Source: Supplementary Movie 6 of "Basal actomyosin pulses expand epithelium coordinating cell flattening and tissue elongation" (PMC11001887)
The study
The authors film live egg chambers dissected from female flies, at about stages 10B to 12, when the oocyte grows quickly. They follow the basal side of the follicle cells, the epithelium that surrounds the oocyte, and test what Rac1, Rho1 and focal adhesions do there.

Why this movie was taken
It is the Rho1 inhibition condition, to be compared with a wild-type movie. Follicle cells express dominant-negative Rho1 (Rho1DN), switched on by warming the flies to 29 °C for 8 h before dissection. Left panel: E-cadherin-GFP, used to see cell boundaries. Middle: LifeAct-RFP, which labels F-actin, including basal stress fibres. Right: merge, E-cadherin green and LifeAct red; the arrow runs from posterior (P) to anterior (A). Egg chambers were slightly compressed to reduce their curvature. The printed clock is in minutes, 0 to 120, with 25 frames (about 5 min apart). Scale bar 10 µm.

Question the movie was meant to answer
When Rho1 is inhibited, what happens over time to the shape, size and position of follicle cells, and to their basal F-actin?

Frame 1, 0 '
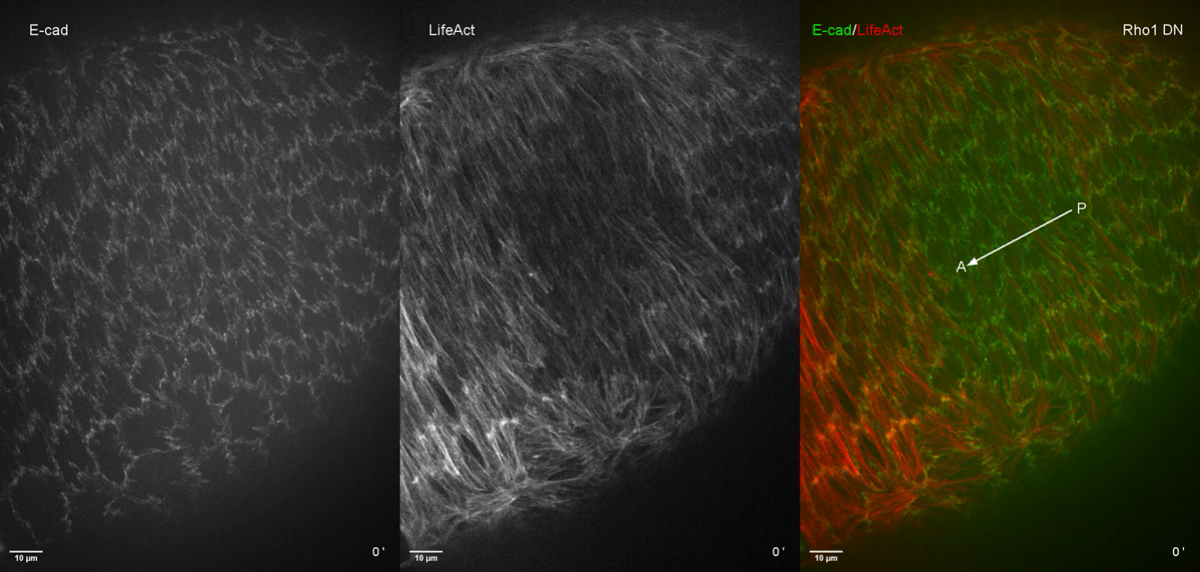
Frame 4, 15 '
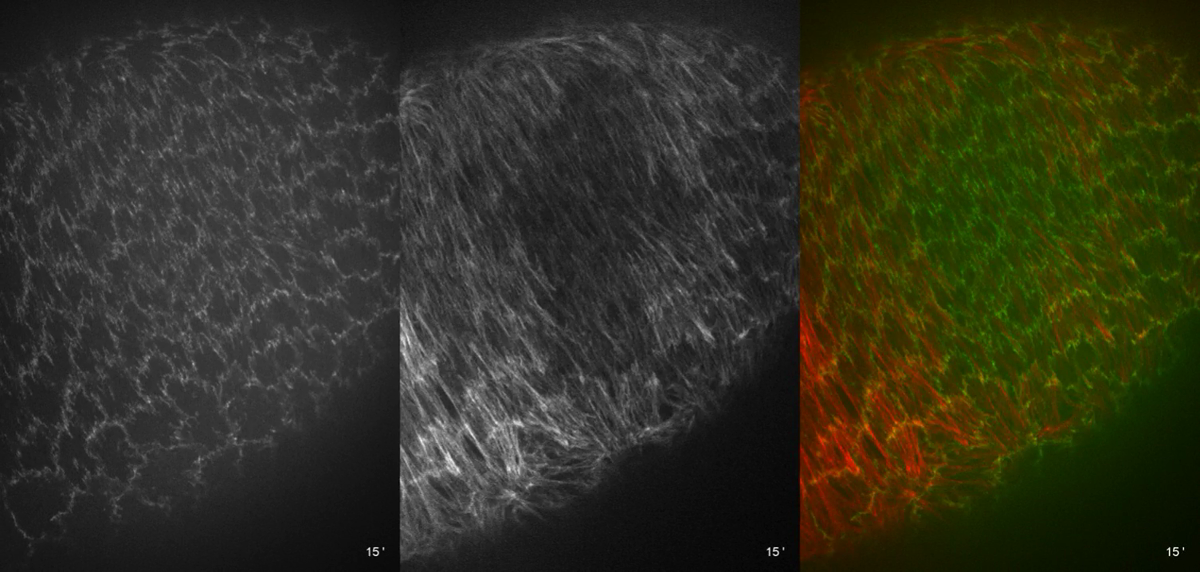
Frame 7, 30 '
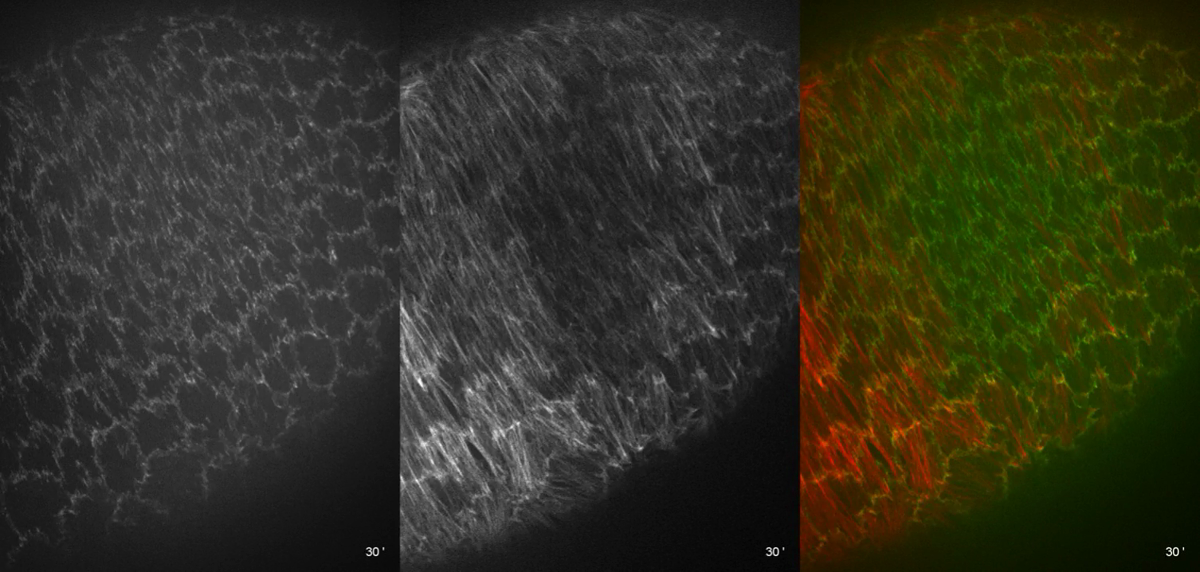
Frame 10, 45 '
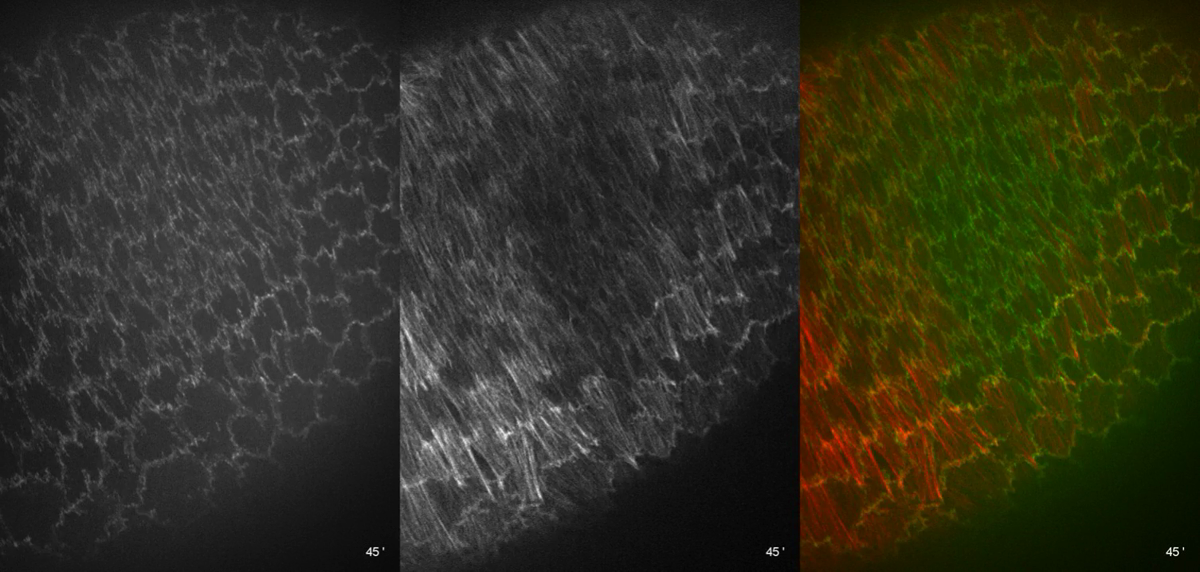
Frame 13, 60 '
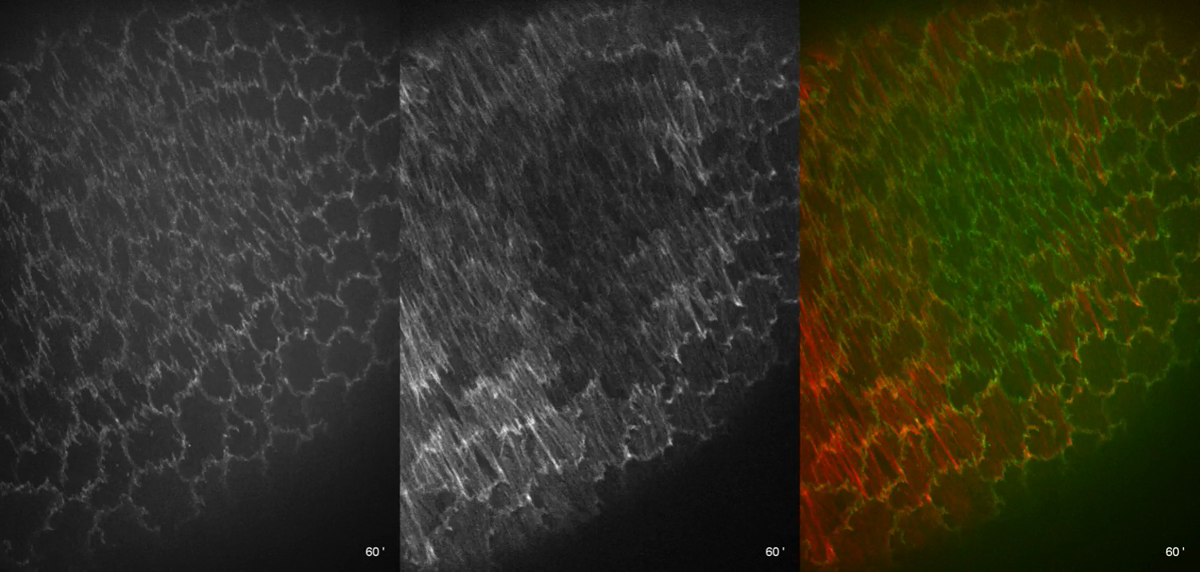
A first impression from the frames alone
Central cells have the least LifeAct signal yet are the last to round up. Seen: the patch is fibre-poor from 0' and stays roughly in place, yet its E-cadherin borders remain combed and its cells narrow. At some times (about 45' to 70') parts of its edge look abrupt, as if following cell borders. This breaks the simple rule that fibre loss lets cells round and spread. Inference: three explanations differ: lower LifeAct expression with normal fibres, contact with the coverslip flattening the centre, or a focal plane at or just outside the basal cortex. If LifeAct and Rho1DN share a driver, dim cells might also carry less Rho1DN; the background does not say this.

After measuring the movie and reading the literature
Dim central follicle cells keep fibres, round late
The dim patch in the middle of this one fly egg chamber still has ordered actin fibres, and it may be part of the dorsal-centre cells that the same study already says do not join the wave of cell expansion.

What cannot be run comes first: Movie 6 carries no dorsal marker, no phalloidin and no per-cell Gal4 reporter, so identity and the cause of dimness are untested. Everything below is one chamber.

The first reader saw central follicle cells that had lost their fibres yet would not round up. The patch is really dim, in 13 of 13 frames measured, at roughly 65-85% of its neighbours, with E-cadherin not reduced. But dim is not fibreless. Aligned fibres are visible when brightened, and in cell interiors, borders masked, alignment is no lower in the patch (7 tiles) than elsewhere, 0.59 against 0.48 at 0' and 0.30 against 0.21 at 120'. Noise off the tissue gives almost none. Alignment does fall by about half over the film, and fine contrast is below that of posterior cells at mid-film.

So the rule is not broken here. Borders stay combed where interior fibres stay aligned (rho 0.40-0.58, 59-61 correlated tiles), not where LifeAct is bright. The relation is weak in Movies 5, 7 and 8 (about 0.3), so I claim it for this chamber only. Nor is the patch alone in being last: 4-5 of its 7 tiles are in the most combed third, and brighter anterior cells are more combed at 120'.

Why late? Posterior cells and the outer flanks round first, leaving a combed centre. In wild type the paper describes dorsal-central columnar cells that stay out of the wave, with ordered fibres and stable outlines, and gave that answer to a reviewer who asked about the dim middle of Movie 1. I put this at 55%. Against it, the dim patch is closed towards the anterior and fades with time, whereas Movie 1's Myosin-II wedge opens forward and develops, and the cells just beside the patch are as combed as the patch. A plain posterior-to-anterior wave remains possible (35%).

The dimness may be reporter level: LifeAct is a slbo fusion, Rho1DN is driven by Tj-Gal4, so dim LifeAct does not report Rho1DN dose. Weaker F-actin, focus and glass contact are not excluded.

The Rho1DN panels I viewed, Figs 3, 4 and Supplementary Figs 6-8, do not separate regions. What may be left as new is a central group rounding late under Rho1DN, in one chamber. That is a modest addition to what the paper already reports in wild type.

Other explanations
1. Ordinary posterior-to-anterior wave, patch not dorsal: about 35%. For: posterior rounds first, most combed spot is anterior of the patch, neighbouring lateral cells equally combed. Against: outer flanks round before the centre in the anterior band.
For the dimness only: 2. Reporter level (slbo::LifeAct-RFP fusion) over normal fibres: about 50%. For: interior alignment not lower, cell-scale steps. Against or untested: no expression control; uniformly thinner fibres would look the same.
3. Weaker real F-actin with order kept: about 20%; needs phalloidin.
4. Focal plane off the basal cortex in the centre: about 15%. Against: combed E-cadherin borders, with high-pass SD 6.5 v 6.4-6.9 at 0'. For: single plane, E-cadherin haze brightest at the centre.
5. Glass contact or compression: about 10%. For: central, present from 0', mild central dimming in some other movies. Against: not seen in wild-type Movie 4. No uncompressed movie.
6. Shared driver so that dim cells carry less Rho1DN: about 5%. Against: Rho1DN by Tj-Gal4 with Gal80ts, LifeAct by the slbo enhancer. Uneven Tj-Gal4 output is untested.

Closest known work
Nearest: PMC11001887 (source, opened). Same: wild-type dorsal-central cells stay out of the wave with ordered fibres and compact outlines. Differs: not described by region under Rho1DN; the dim middle it discusses is Myosin-II. PMC7071586 (opened at passages): dorsal epithelium thicker and columnar at S10B, basal filaments differ dorsally; fixed phalloidin in wild type and gurken, and dorsal centripetal cells show condensed, not weaker, filaments. Openings only, not opened: PMC3967936, PMC7263567 and PMC7174421. Left as new: at most that a central group rounds late with fibres kept under Rho1DN, in one chamber.

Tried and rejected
Rejected: 'fibre-poor' as absence of fibres; shared driver. Border contribution to the alignment test: checked by masking ridges; rho falls from 0.62-0.79 to 0.40-0.58 but stays positive. Not relied on: thresholded edge profile; watershed areas, which in Movie 1 at 150' even give a larger centre (1026 px) than flank (771 px), against the small-cell reading, with hand-placed boxes. The Movie 1 midline strip in a check shows no dim strip; it was offset by hand and runs off the tissue at 0', so it is not used, while the DV profile and the frames show the dim wedge. In Movies 5, 7 and 8 alignment predicts combing only weakly (rho 0.28-0.32), and in wild-type Movie 4 brightness does as well (0.53), so the relation is not a general rule. Pages 10 and 12 were legends only.

